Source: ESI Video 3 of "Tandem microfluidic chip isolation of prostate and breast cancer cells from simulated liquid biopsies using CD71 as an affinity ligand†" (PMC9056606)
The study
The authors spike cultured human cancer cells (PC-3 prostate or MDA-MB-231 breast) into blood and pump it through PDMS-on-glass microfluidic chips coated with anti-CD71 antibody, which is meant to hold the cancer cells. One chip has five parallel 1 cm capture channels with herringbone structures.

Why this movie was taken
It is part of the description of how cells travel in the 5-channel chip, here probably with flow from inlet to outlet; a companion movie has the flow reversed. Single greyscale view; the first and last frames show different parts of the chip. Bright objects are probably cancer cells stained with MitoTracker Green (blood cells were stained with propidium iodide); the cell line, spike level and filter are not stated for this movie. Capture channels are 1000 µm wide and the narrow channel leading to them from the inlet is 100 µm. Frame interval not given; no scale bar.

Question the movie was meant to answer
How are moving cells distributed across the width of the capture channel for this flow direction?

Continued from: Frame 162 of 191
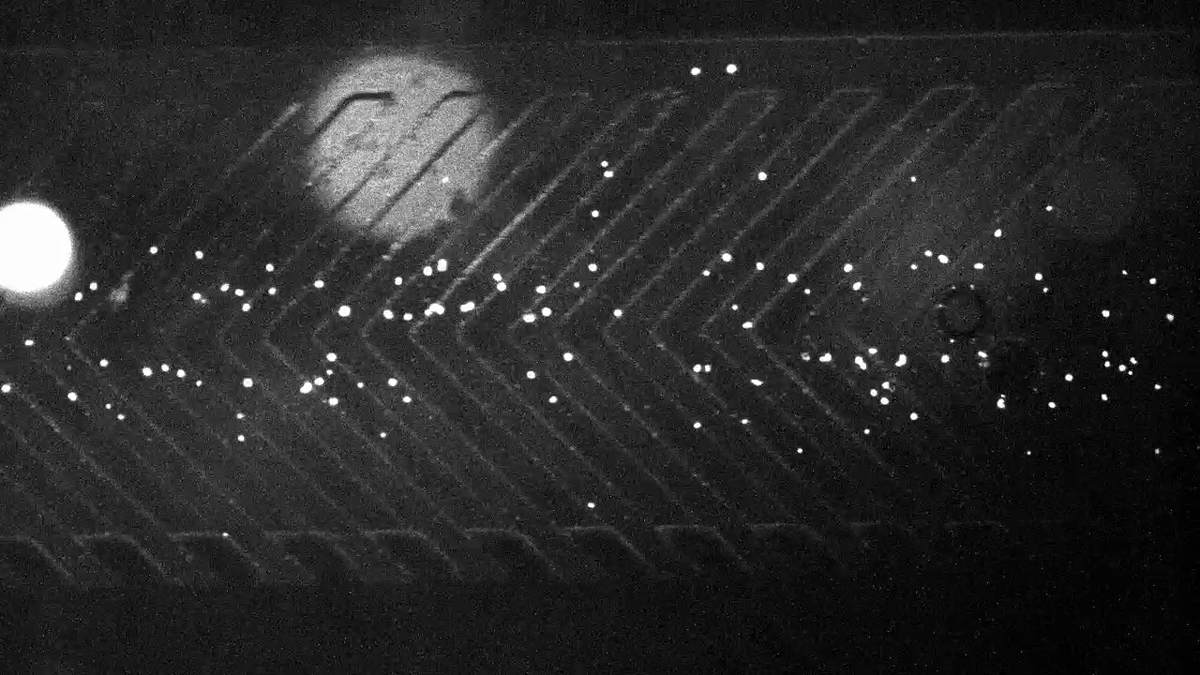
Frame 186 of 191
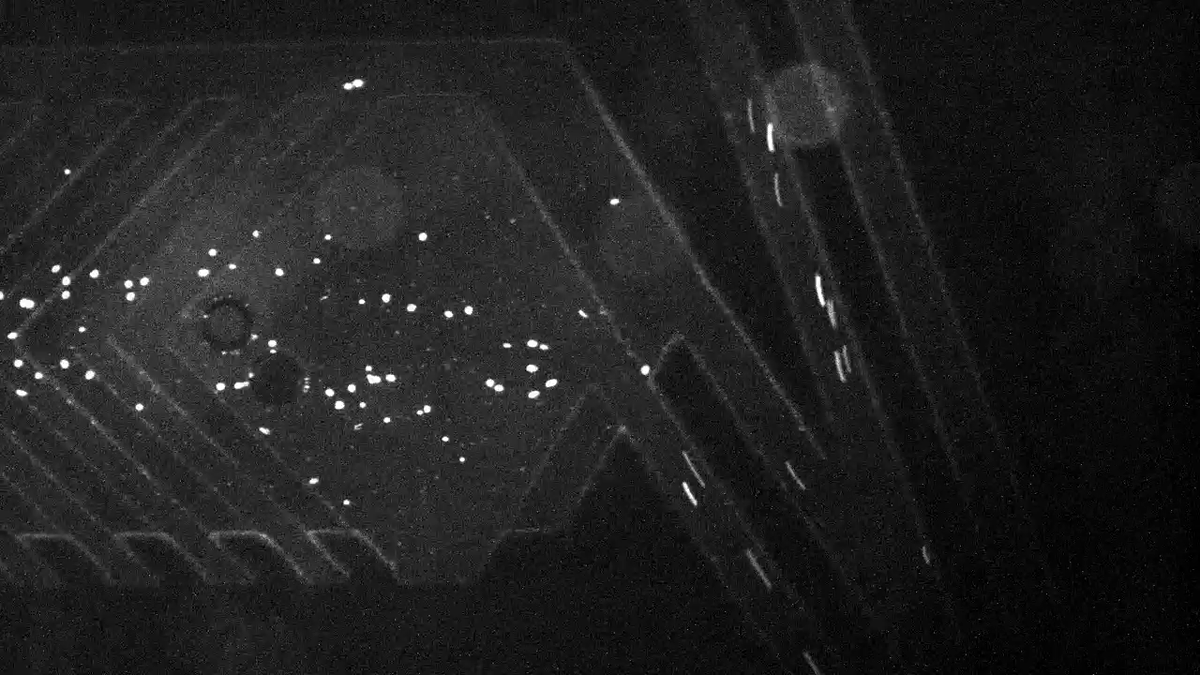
Flow has carried cells past the last chevrons into the groove-free taper, where they funnel into a narrow channel at the far end of the chamber. On the way, cells reaching two round features, probably bubbles or posts, split around them and rejoined downstream, as laminar flow around an obstacle would carry them. Beyond the grooves their paths lose the weave and run smoothly, which supports the grooves as its cause.

Chamber cells are compact dots, so panning cannot explain the 60–80 µm streaks along the narrow channels' axes. Those cells are truly faster, as expected when the same flow enters a smaller cross-section; the speed would leave them less time for CD71–antibody bonding.

The thinner strip between the bands persists a short way beyond the grooves. Here the groove-edged side holds more cells, so neither side's excess is constant.

The cell that had drawn alongside the anchored one on the plain-wall flank moved on without arrest. The mobile pair nearest that wall continued at about 35 µm per frame, but its spacing shrank from roughly 65 to 20 µm, so it does not keep formation; different depths probably explain the speed difference.

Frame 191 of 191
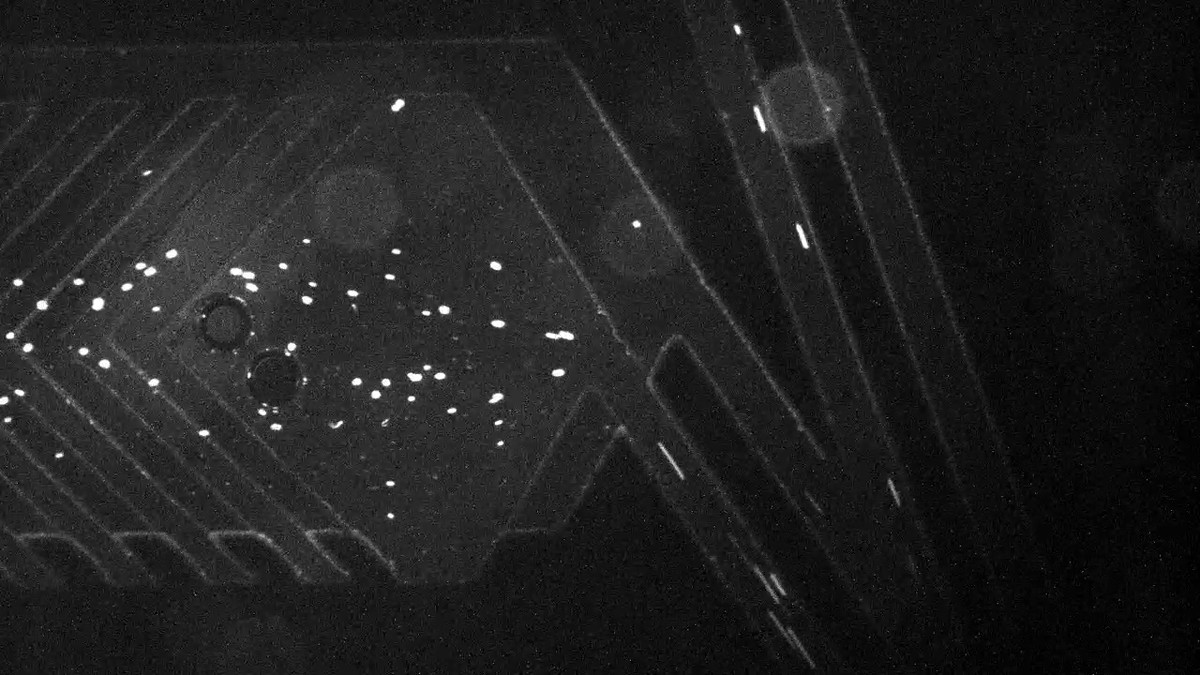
Flow funnels the cells into the outlet without mixing their order, so where a cell lies across the stream seems to set its exit path. A group of about six from the groove-side band speeds up, bends together and enters the near branch at the divider, whereas a dim cell on the plain side curves around the divider's tip into the other branch. One cell approaching the tip lingers, then slides along the near wall, as expected where a stream splits and fluid stalls. Cells in the near branch reach about 85–170 µm per frame, against 30–40 in the chamber.

A few cells skirt one of two round features, probably bubbles or posts, and one creeps past at about 7 µm per frame without stopping. The plain-wall pair slows to about 18, turns inward and now touches or overlaps. The outermost taper cell also creeps along rather than attaching; no new arrest is evident.

Both bands reach the outlet about equally populated, with a thinner strip between them and sparse flanks. Grooves probably help maintain this pattern, but inlet loading remains possible.

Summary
Flow carries cultured cancer cells, probably labelled by mitochondrial dye, through a chamber whose anti-CD71 antibody should hold cells that touch a wall long enough to bind. Because the view pans, later frames show places farther downstream. At the entrance (frames 1–25), cells fan out over much of the width. Over the grooves, flank cells edge toward the chevron apex line while many paths weave about once per groove. Most mid-width cells travel at about 20–30 µm per frame, assuming a 1000 µm width; those in the groove-free strip beside the plain wall reach about 35. Two cells are seen joining one attached clump near that wall: one creeps along it and stops (about frames 34–45), another lodges on its upstream edge (between frames 61 and 68). Most cells pass anchored ones or detour around clumps, including a large cluster (frames 88–130) that shows no clear growth. One small clump crosses about 150 µm sideways along a groove arm (by frame 112). By frames 186–191, cells leave the chevrons and accelerate into the outlet branches, largely keeping their lateral order. Capture occurs, but nothing shows that CD71 causes it.

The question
Largely answered. For flow from the feed toward the far outlet, moving cells become unevenly distributed. The central 300 µm or so holds roughly 40% of the moving signal at the entrance (frames 12–22) but about 65–80% farther along (frames 36–179), with anchored cells left out. There two bands flank the apex line with a thinner strip between them (clearest in frames 112, 155 and 162). The outer flanks are sparse but not empty, and neither band is consistently fuller. In the companion movie, cells move the opposite way relative to the same chevrons and run along both sides, leaving the middle nearly empty over most of the chamber. That reversal makes groove-driven circulation a better explanation than inlet loading alone. Dim edges may hide some cells, and depth is not visible.

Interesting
1. The grooves probably gather cells into two bands beside the apex, leaving much antibody-coated surface little used; reversing the flow moves the cells to the sides. In other channels, V-shaped grooves drive settled particles and cells toward the centre, where simulations show upward flow [PMC8392838], which might help keep the midline thin. The pattern is clear; the cause is well supported but unproven without a smooth-channel control. Track cells in three dimensions in both directions.

2. The cells seen stopping joined a clump already attached, one after creeping along it. Captured cells may therefore become anchors for others, so a count of held cells could include some not bound to antibody. Two events are certain, the adhesion molecule is not. Film from first loading, with isotype-antibody coating, CD71 blocking and CD71-low cells as controls.

3. Equally placed cells differ about twofold in speed. Slow cells may lie near the floor or ceiling, where antibody contact is likelier; side-wall distance does not explain it, since the lane beside the plain wall is among the fastest. I am moderately confident about depth. Confocal tracking could test whether slow cells are caught more often, and whether surface CD71 level matters.

